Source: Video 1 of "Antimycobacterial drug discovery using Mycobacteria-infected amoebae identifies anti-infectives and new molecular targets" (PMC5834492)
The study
The authors test 168 compounds from the GlaxoSmithKline TB-set on Mycobacterium marinum, a stand-in for M. tuberculosis, in broth and inside host cells: the amoeba Acanthamoeba castellanii and the murine microglial phagocytic line BV2.

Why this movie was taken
It is the vehicle control (DMSO, no test compound) for the BV2 infection assay, the reference for compound-treated wells. Bacteria were spun onto BV2 cells (MOI 3), extracellular bacteria were washed off, and infected cells were kept at 32 °C in DMEM with serum (5x10^4 infected cells per well). Single panel: transmitted light (grey) shows the cells; green is GFP made constitutively by the bacteria, a proxy for bacterial mass that does not disappear at once when bacteria die. High-content widefield microscope, 20x 0.75 NA air objective. The printed clock runs from 0 to 72 h over 73 frames. No scale bar is visible. The assay generally included 10 µM amikacin against extracellular bacteria; whether it is present here is not stated.

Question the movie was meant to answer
Without a test compound, what happens to the bacterial signal and the host cells over time, and where are the bacteria relative to the cells?

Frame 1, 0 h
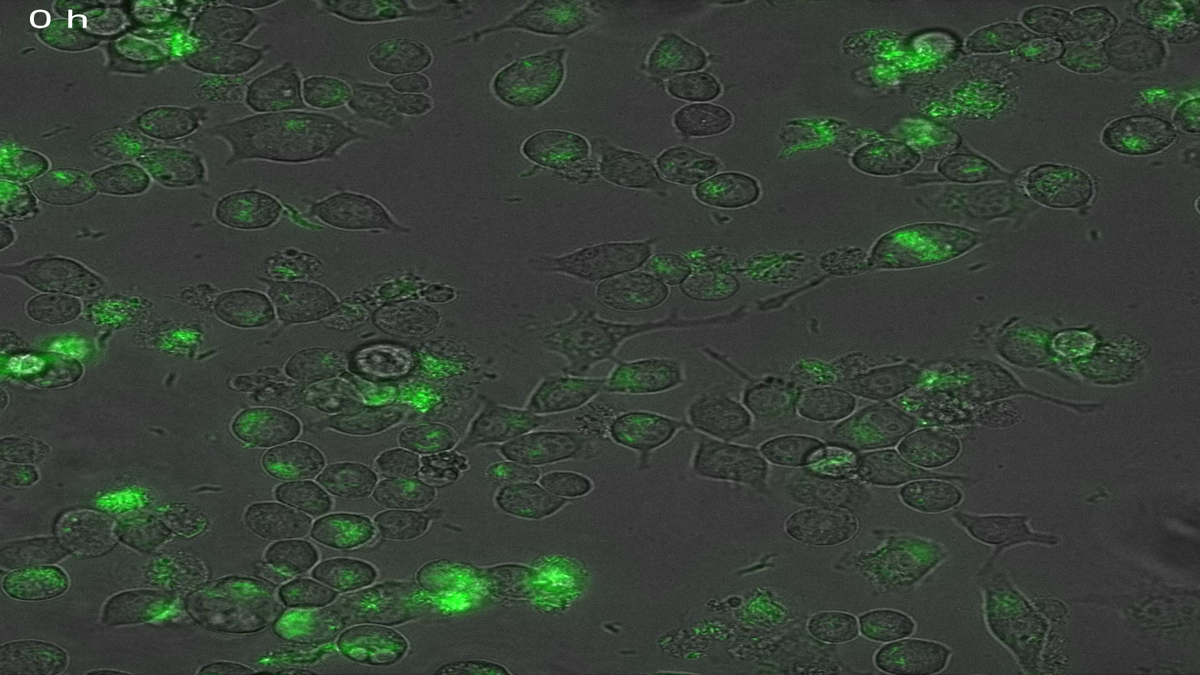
The system is a contest between BV2 microglial phagocytes and *Mycobacterium marinum*. Microglia engulf bacteria and normally deliver them to acidic, degradative lysosomes. In other work, *M. marinum* stalls phagosome maturation and uses its ESX-1 secretion system to damage the vacuole, reach the cytosol, replicate and eventually kill its host. With only DMSO present, the movie asks how that contest runs undrugged: whether bacterial mass, reported by constitutive GFP, outpaces the host cells, which can also divide, and whether it stays with them.

At clock 0 uptake has already happened, and the load is very uneven. Many smooth-edged, intact cells hold small GFP patches, often to one side of the cell body, as expected for bacteria in vacuoles, though GFP cannot show the compartment. Others have little or no visible signal, while a few cells and clumps are packed with bacteria, probably because mycobacteria stick together and are taken up as aggregates. Widefield imaging cannot always separate bacteria inside a cell from those on its surface.

Most hosts look viable, either rounded, perhaps from recent handling, or spread with processes. Some granular, blebbed bodies, several with GFP, look like dying cells or remnants, so damage precedes the recording. Little GFP lies free between cells, consistent with washing.

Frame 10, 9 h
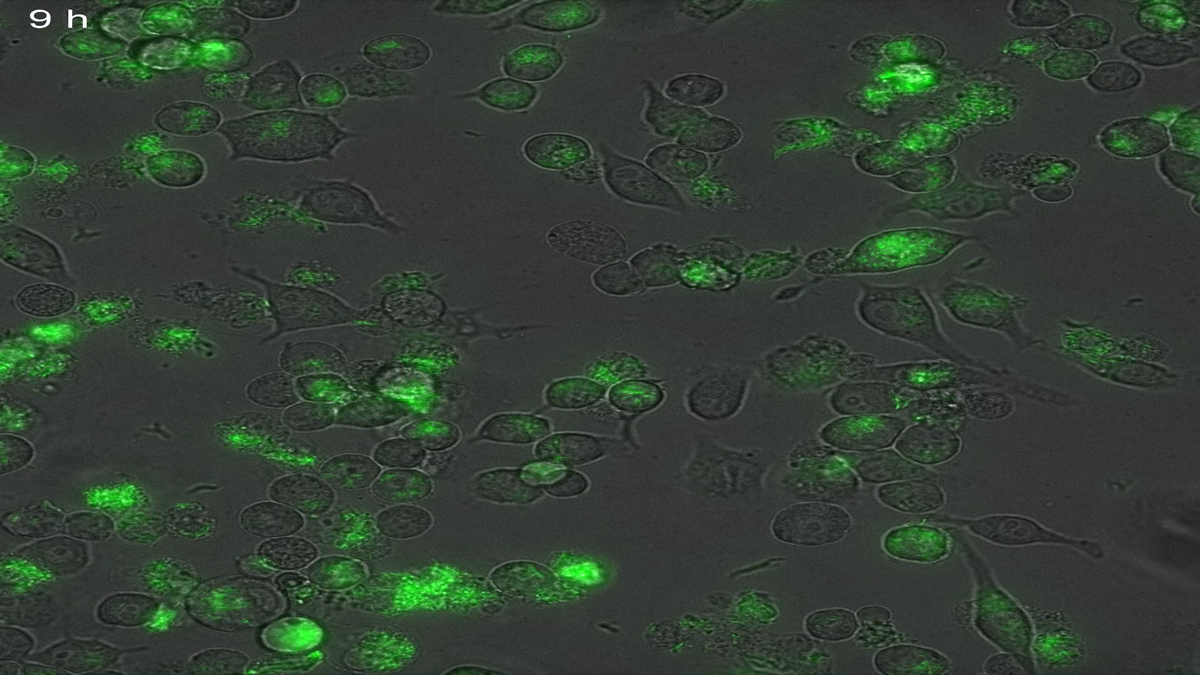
The infection is now killing hosts one at a time, and the bacteria outlast them. A smooth, rounded microglial cell with a compact GFP patch stays intact to about 4 h, turns granular by 6 h, and by 8–9 h leaves a loose bacterial patch without a cell outline. A neighbour did the same within the first 3 h, and the heavily loaded cell below them has spread into a broad bacterial mass. Loss of the smooth outline within a couple of hours suggests lytic death, probably after ESX-1-dependent membrane damage, though no membrane marker tests this.

Bacterial mass is rising meanwhile: GFP summed over the field is already about 30% higher than at 0 h, so growth in the surviving hosts probably outweighs any killing. The released bacteria stay clumped in the remains, in reach of neighbouring phagocytes. Load alone does not predict death: a dim cell rounds up and turns granular, while a heavily infected spindle-shaped cell survives with its GFP patch larger, consistent with intracellular growth. Surviving cells still move and extend processes. Persisting GFP does not prove the released bacteria are alive.

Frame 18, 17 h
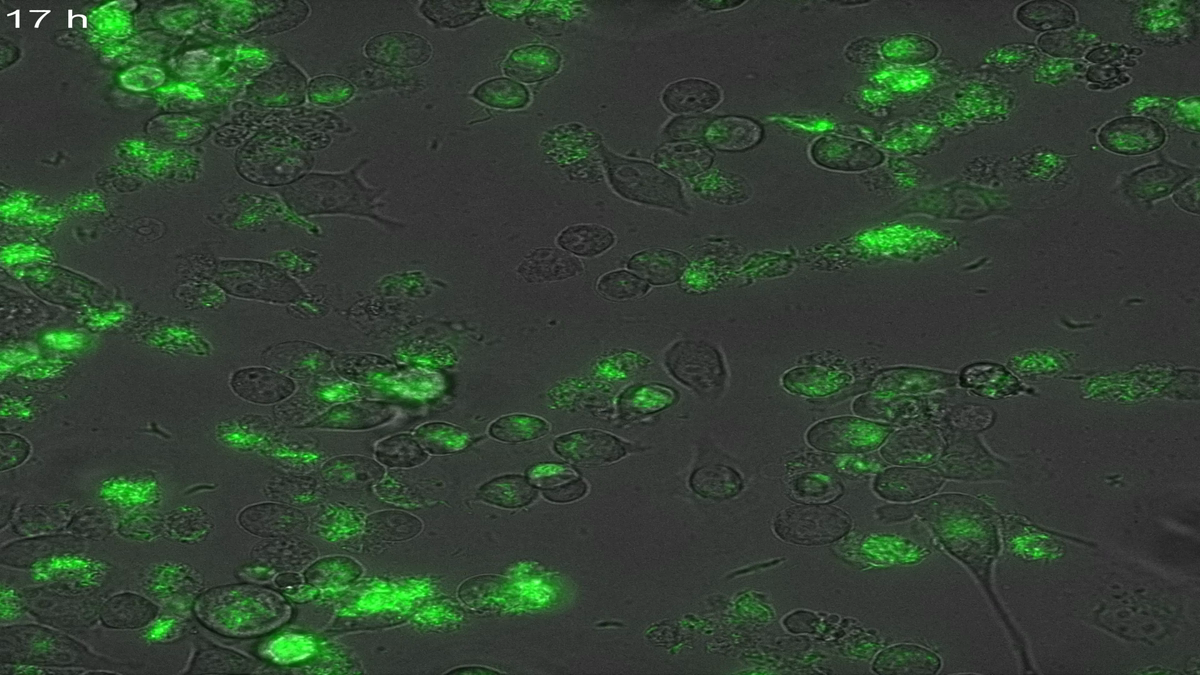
Host lysis continues cell by cell, turning intracellular bacteria into exposed clumps. The heavily infected spindle cell that was surviving at 9 h loses its outline by 12 h, so its growing load only delayed death; its bacteria remain where it stood. The rounded infected cell beside the long-process microglial cell breaks down around 13–14 h, and one of a touching infected pair between 14 and 16 h, while its partner stays intact. In the central cluster, one host is smooth at 12 h, granular by 13 h, shrunken at 14 h and a ragged bacterial remnant by 16 h; this condensation makes a single lytic route less certain.

By 16 h, one loose bacterial patch is drawn into a dense strand against a rounded neighbour, suggesting that a phagocyte is gathering released bacteria, though internalization is unproven. Field GFP climbs steadily, by roughly a quarter over these eight hours, consistent with growth. The extra jump between 16 and 17 h is not replication: much of it comes from bright bacterial clumps shifting into view at the left edge beside a moving microglial cell, so live hosts also carry or push bacteria about.

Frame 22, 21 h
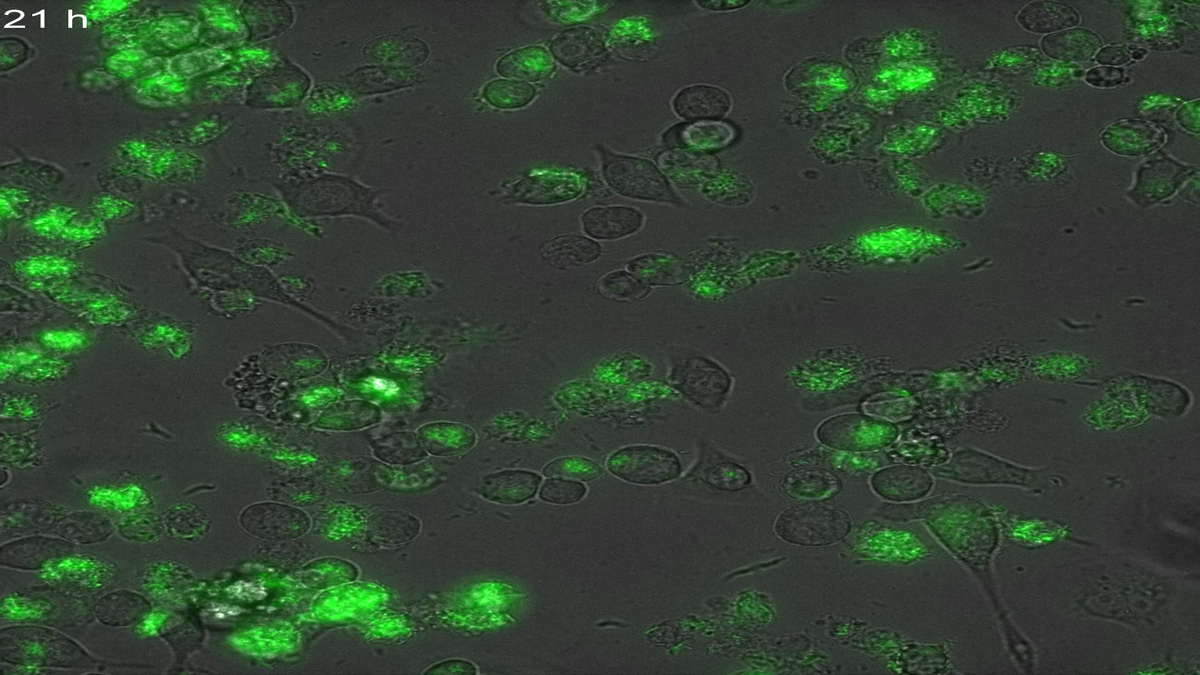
Released bacteria are now feeding a second round of infection, as surviving microglia crawl into the debris. A weakly labelled phagocyte reaches the dense bacterial strand by 19 h; at 20 h the strand is gone and the phagocyte carries a bright GFP load. So the strand probably went to this newcomer, not the rounded neighbour I suggested earlier, which itself becomes granular by 21 h. Two other microglia move onto loose patches, whose bacteria are now bunched against or within them, though widefield cannot prove internalization.

Infected hosts keep lysing. One faintly infected spread cell rounds up at 18–19 h and is a granular bacterial patch by 20–21 h, and a smooth infected cell roughens at 20 h and loses its outline by 21 h. The large infected sphere collapses into refractile debris.

A cell without visible GFP instead breaks into a cluster of blebs between 19 and 20 h and is still clustered at 21 h. This resembles apoptosis, perhaps bystander death, so hosts probably die by more than one route.

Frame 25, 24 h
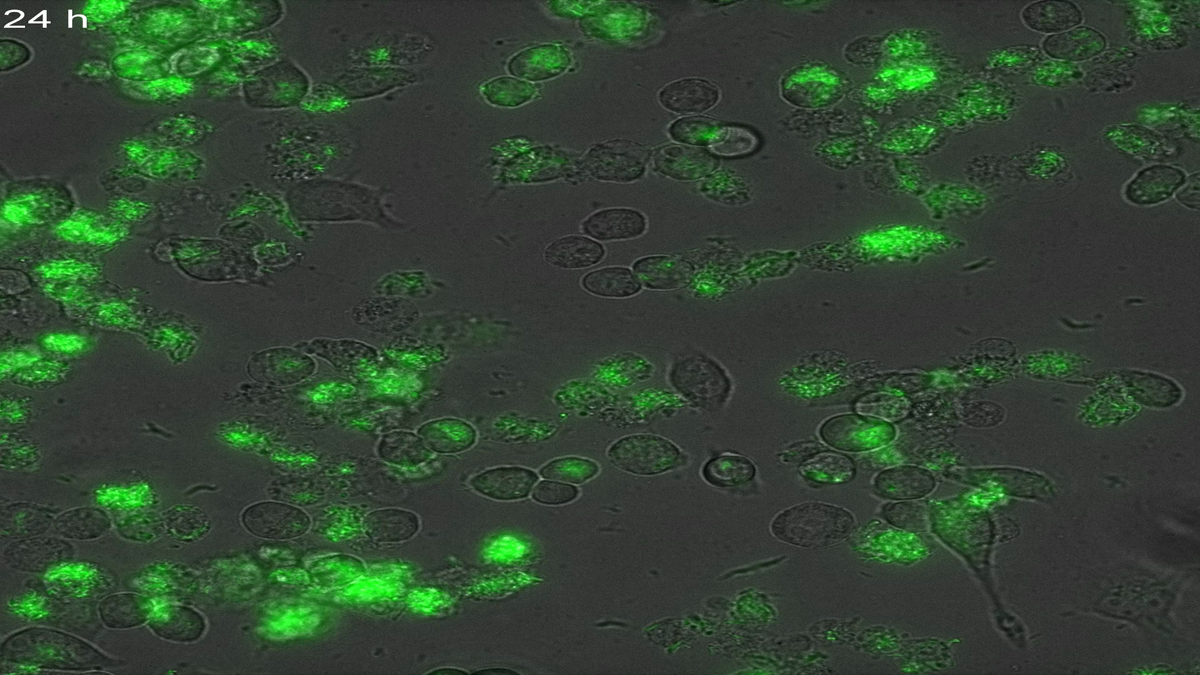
Microglia are still gathering released bacteria while infected hosts die around them. At the left edge, a phagocyte with little GFP that had crawled up to a bright bacterial clump by 21 h is wrapped around it by 24 h, within one smooth outline. The long, thin microglial cell, with bacterial remains against its sides, retracts by 23 h and is compact at 24 h, with GFP now over it. Each probably reflects phagocytosis. Near the phagocyte with the long lower process, another clump is pulled off its spot between 22 and 23 h, just as a second microglial cell's thin process, along which the clump had lain, disappears. The retracting process may have dragged it, so the long-process cell need not be the collector.

Lysis frees more bacteria. A GFP-bright oval cell becomes a loose patch by 23 h, and a smooth infected cell in the central cluster loses its outline between 23 and 24 h.

A weakly infected cell blebs at 22–23 h, then is a diffuse granular remnant by 24 h. This resembles apoptosis followed by secondary necrosis, so blebbing is not limited to uninfected bystanders, as I had suggested. The earlier blebbed cluster, compacted at 23 h, also largely disperses by 24 h; breakdown and clearance both remain possible. Several spread cells have rounded up, which alone does not show death.

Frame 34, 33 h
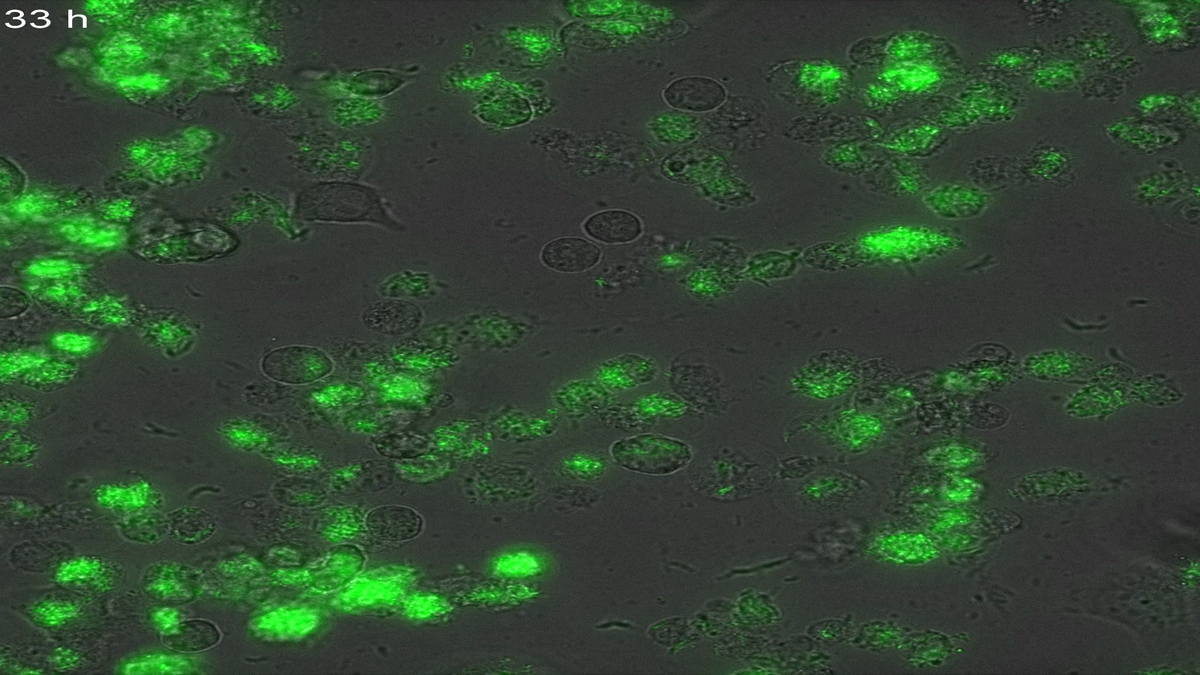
Hosts are now being lost quickly while bacterial mass keeps rising, and gathering released bacteria often ends with the collector's own death. The phagocyte at the left edge that had wrapped around a bright clump is round and tense by 27 h and still smooth at 31 h; its outline frays at 32 h and is gone at 33 h, about nine hours after uptake and as expected for membrane rupture. The long-process cell, still extended at 26 h, has lost its process and outline by 27 h, leaving bacterial clumps roughly in place. In *M. tuberculosis*-infected human macrophages, cells that internalize dead infected cells are likewise very likely to die [PMC5319838]. Field GFP rises by about 15% over these nine hours, more slowly than early on.

Cells without obvious GFP die too: a spindle-shaped microglial cell breaks down between 29 and 30 h, and one of three dim rounded neighbours between 30 and 31 h. The second leaves a small GFP streak in its remains, so it probably carried a few bacteria. Undetected infection therefore explains some of these deaths, while toxic debris or culture stress may explain others.

Clearance persists locally. The formerly long, thin phagocyte sweeps over rounded debris at 26–27 h, then compacts, with large inclusions and GFP patches by 33 h, suggesting uptake of dead-cell material along with bacteria. Its triangular neighbour stays intact beside a bacterial strand without visibly taking it up, so proximity alone does not ensure uptake.

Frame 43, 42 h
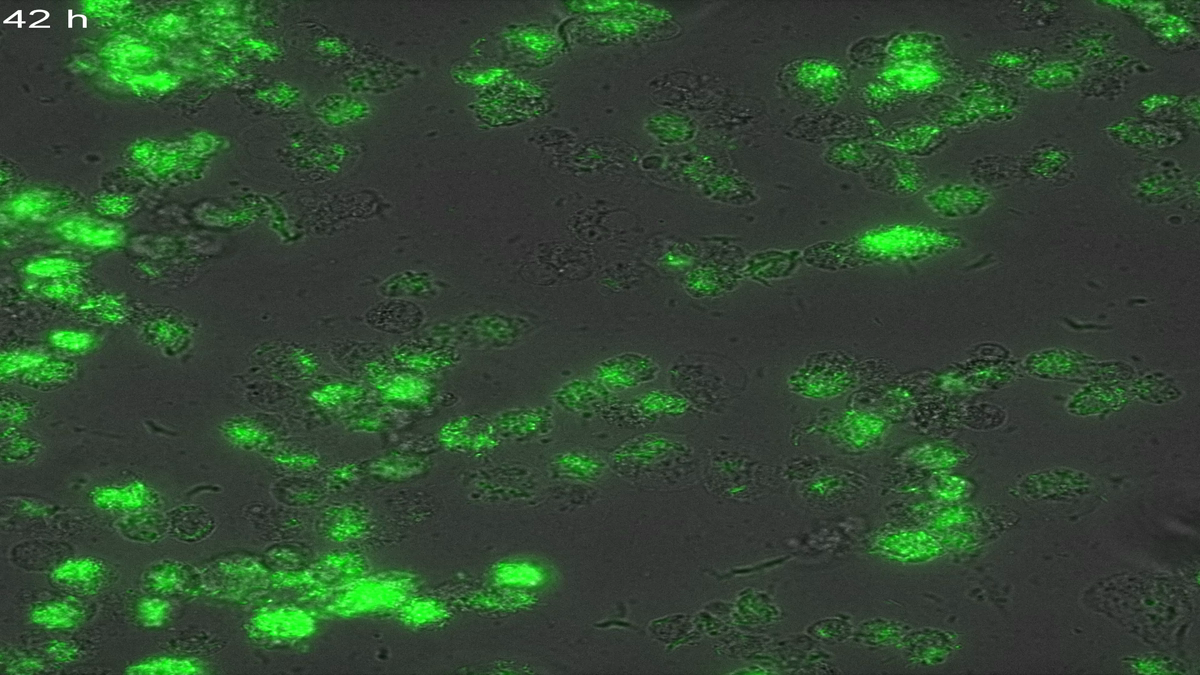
The last recognisable microglia die in this interval, leaving the bacteria almost without intact hosts. A smooth, modestly infected cell in the central cluster turns granular by 34 h and loses its outline by 35–36 h, leaving a small bacterial strip. The large oval infected cell also breaks down by 36 h, and its bacteria stay in a loose patch. The phagocyte that had swept up debris comes apart between 36 and 37 h and leaves its large inclusions behind, so much of its cargo was probably still undigested.

Hosts with little or no visible GFP fare no better. Of the rounded pair, one breaks down at 34 h and the other at 35 h. The triangular cell roughens at 39 h, splits into granular debris and a smooth bleb at 40 h, and is debris by 41 h. Culture stress may add to bacterial killing but is probably not sufficient: in a companion well given an anti-infective compound, BV2 cells stayed intact and motile for 72 h, although its bacterial signal was lower from the start.

With few phagocytes left to collect them, the bacterial clumps stay put, yet they go on brightening: field GFP gains about another 10%, roughly a third of the gain in the first nine hours. Bacterial mass is probably still increasing in or on the corpses, but slowly; residual amikacin, if present, or loss of the living host could be the brake. GFP cannot establish viability.

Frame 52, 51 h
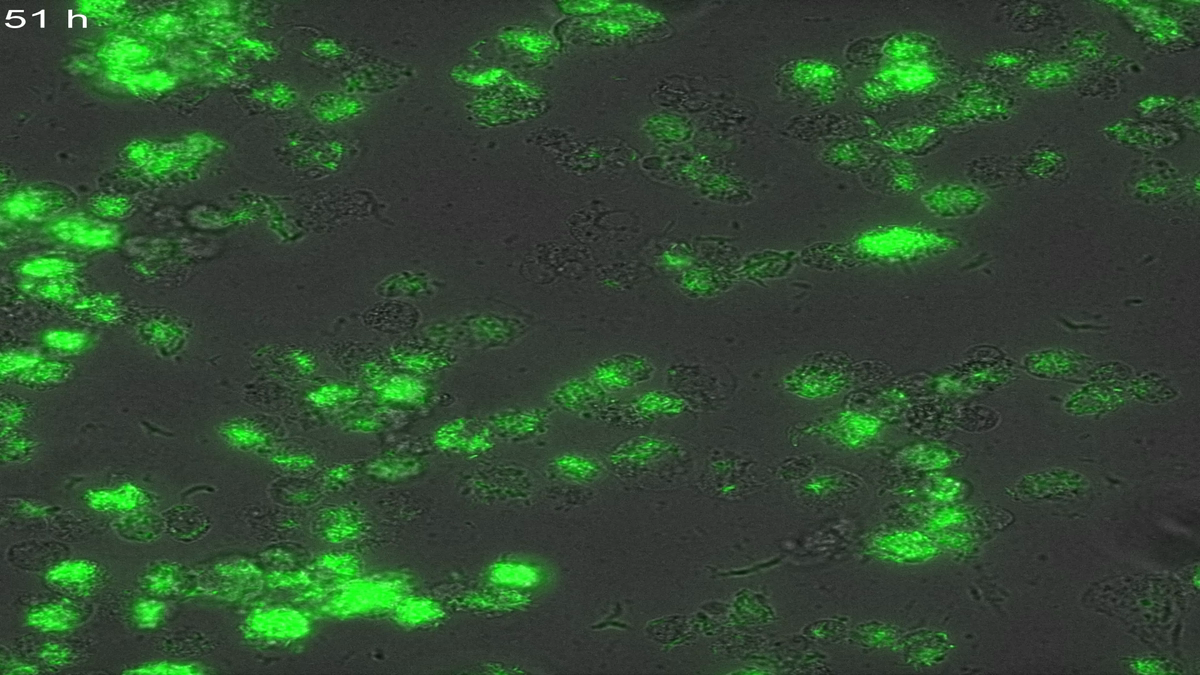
The hosts have stopped: no microglial cell visibly moves, extends a process, rounds up or divides between 42 and 51 h, which supports the earlier reading that few if any working hosts remain. The granular remnants and their bacterial patches keep the same arrangement, and no clump is gathered or carried away, so the earlier redistribution of bacteria did depend on live phagocytes.

The bacteria have not stopped. GFP in typical patches that are not saturated rises by about 11% over these nine hours, equivalent to doubling in roughly 60 h, while some patches stay flat, so this is not a uniform change in brightness. The patches brighten in place rather than spread. Slow growth within the corpses is the simplest reading; *M. tuberculosis* likewise grows as a clump inside dead macrophages, though faster, with a doubling time of about a day [PMC5319838]. *M. marinum* in rich broth typically doubles within several hours, so something here restrains it: perhaps residual amikacin, if present, or the loss of a living niche. Stable GFP accumulating in non-dividing bacteria could also contribute.

Many patches still sit within faint rounded host outlines, so "released" was too strong for some: these bacteria probably remain lodged in cell corpses, whose membrane integrity is untested.

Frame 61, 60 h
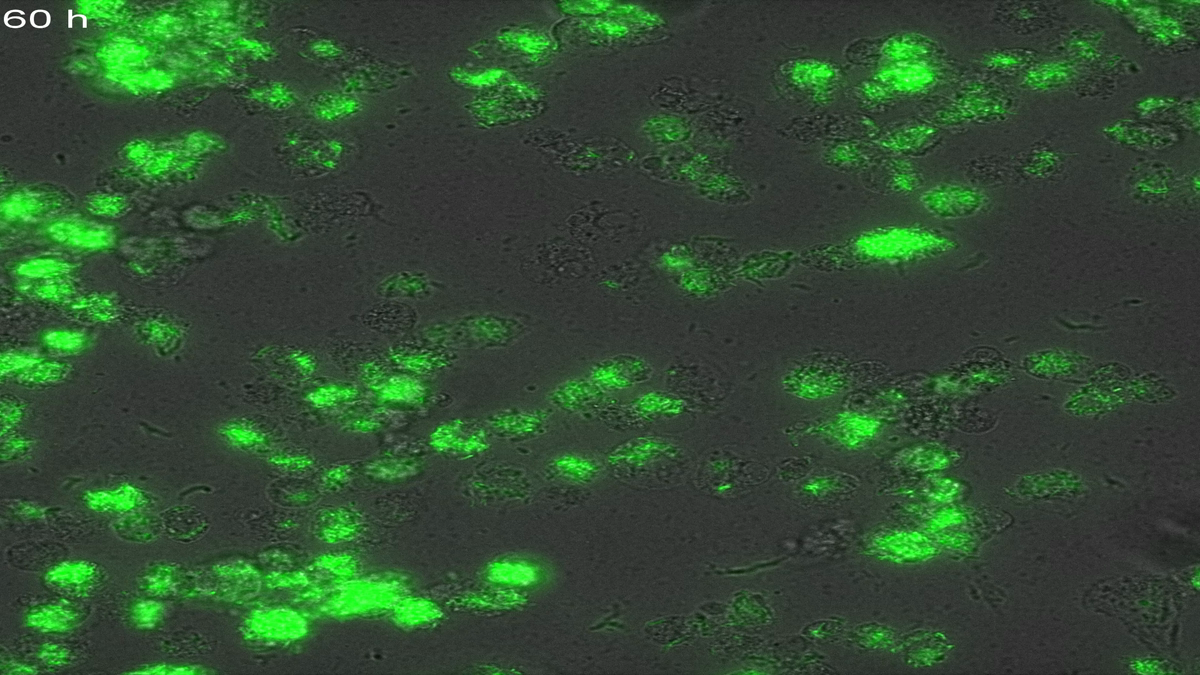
The hosts stay inert: no microglial cell moves, rounds up or divides between 51 and 60 h, and even the pale, swollen bodies beside the left-hand bacterial clumps keep their form. The corpses, with or without visible GFP, are neither cleared nor obviously breaking down further, as expected once no phagocytes remain to remove them.

The bacterial signal keeps creeping up. Typical unsaturated patches gain about another 10% over these nine hours, nearly the pace of the previous interval, so host death has not abruptly ended accumulation. The gain is local: patches brighten inside the same host remnants, and no new microcolonies appear in the open spaces. In other work, *M. marinum* growing freely outside cells can form elongating cords, but none extend from these clumps. Slow growth confined to the corpses fits this pattern, with amikacin, if present, or poor conditions as possible brakes. Continued GFP accumulation in bacteria that are not dividing is an alternative that this reporter cannot exclude.

